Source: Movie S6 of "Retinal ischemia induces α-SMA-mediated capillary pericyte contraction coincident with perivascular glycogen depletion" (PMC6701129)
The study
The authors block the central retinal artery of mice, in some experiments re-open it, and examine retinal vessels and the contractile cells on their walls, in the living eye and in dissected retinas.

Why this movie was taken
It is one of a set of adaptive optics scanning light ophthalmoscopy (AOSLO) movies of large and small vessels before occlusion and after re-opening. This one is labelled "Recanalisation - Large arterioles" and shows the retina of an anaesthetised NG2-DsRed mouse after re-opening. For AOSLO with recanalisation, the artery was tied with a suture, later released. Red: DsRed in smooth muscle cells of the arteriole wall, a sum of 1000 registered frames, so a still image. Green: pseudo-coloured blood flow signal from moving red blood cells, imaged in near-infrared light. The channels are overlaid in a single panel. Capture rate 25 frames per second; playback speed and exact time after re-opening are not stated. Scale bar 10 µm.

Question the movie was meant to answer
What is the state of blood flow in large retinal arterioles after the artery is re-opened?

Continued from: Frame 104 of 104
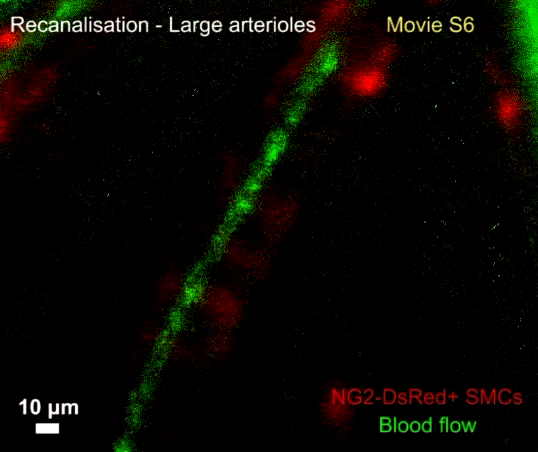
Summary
Smooth muscle cells around retinal arterioles set lumen diameter, and so resistance and inner retinal supply. After ischaemia, sustained contraction could limit flow even though the feeding artery is open. Times are frame numbers, because playback speed is unknown; each image is held for two frames, so the clip contains 52 distinct images.

From frame 1 to 104, moving red cells register along the central arteriole in an unbroken column about 6 µm wide at half its peak signal (roughly 10 µm overall), between DsRed-positive muscle cells spaced more widely. Its track neither widens nor narrows lastingly, and its mean signal stays within about 20% of average: fullest at frames 72–74, sparsest at 38, 92 and 96. Signal is persistently low at two fixed places, below the strongly labelled muscle cell and beside the lower muscle cells, and flickers on top of that pattern. Both fill by frame 74; the lower one is at its sparsest at 76. Fast reversal fits varying red cell spacing or speed, or slight defocus, better than contraction.

Both neighbouring vessels stay perfused. The one beside the isolated muscle cell gains marginal signal at frame 20, loses it at 32, regains it by 36, loses it at 52, regains it at 54 and loses it at 68, with only partial return by the end. Its core stays perfused throughout, dimming briefly near frame 76.

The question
The movie answers partly. After re-opening, red cells move through the central arteriole and its two neighbours throughout the clip. Even at frames 76 and 96 the central column stays above background along its length. The authors' movie of non-reperfused microvessels after re-opening shows pericytes with no flow column, so this kind of imaging can show missing flow.

Whether flow is normal remains unanswered. Speed and direction are not measurable here, and the clip has no pre-occlusion view. The authors' pre-occlusion arteriole movie has a column about as narrow (5–6 µm at half height), with similar beading and flicker, so the narrow column here is not good evidence of constriction; the two are not known to be the same vessel. The still DsRed image cannot show contraction, and downstream capillaries are not tested. In kidney, capillaries rather than arterioles stay constricted after ischaemia (PMC8947765), so flowing arterioles would not rule out blocked capillaries.

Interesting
First, the central red cell column is much narrower than the spacing of its flanking muscle cells (roughly 20 µm or more). A cell-free plasma layer is only about 2 µm in a healthy mouse arteriole, and motion contrast there matches the plasma-filled lumen within about 3% (PMC6516827), so plasma alone cannot fill the gap. A thick wall, or flow at the lumen edge lost to focus, is more likely. Labelling plasma and imaging wall and lumen of one vessel before and after occlusion would test it.

Second, the weak points are fixed features with flicker added. About nine tenths of the variation in the column is a pattern that does not change, and no travelling clusters can be followed. Segments mostly rise and fall weakly together; the opposite changes at single steps are exceptions. Mildly narrow or defocused segments are plausible with moderate confidence, and the same beading before occlusion argues against an ischaemic cause. Fast line scans along the vessel, with focus stacks and muscle calcium imaging, could separate these.

Third, the neighbour's marginal signal rises and falls together with signal over the isolated muscle cell's body, which lies outside the blood stream, and independently of the central arteriole. A focus shift that spreads the vessel's signal is therefore the leading explanation, with moderate confidence; a true change in slow edge cells is less likely. Recording focus, ECG and breathing with velocity profiles would test it.

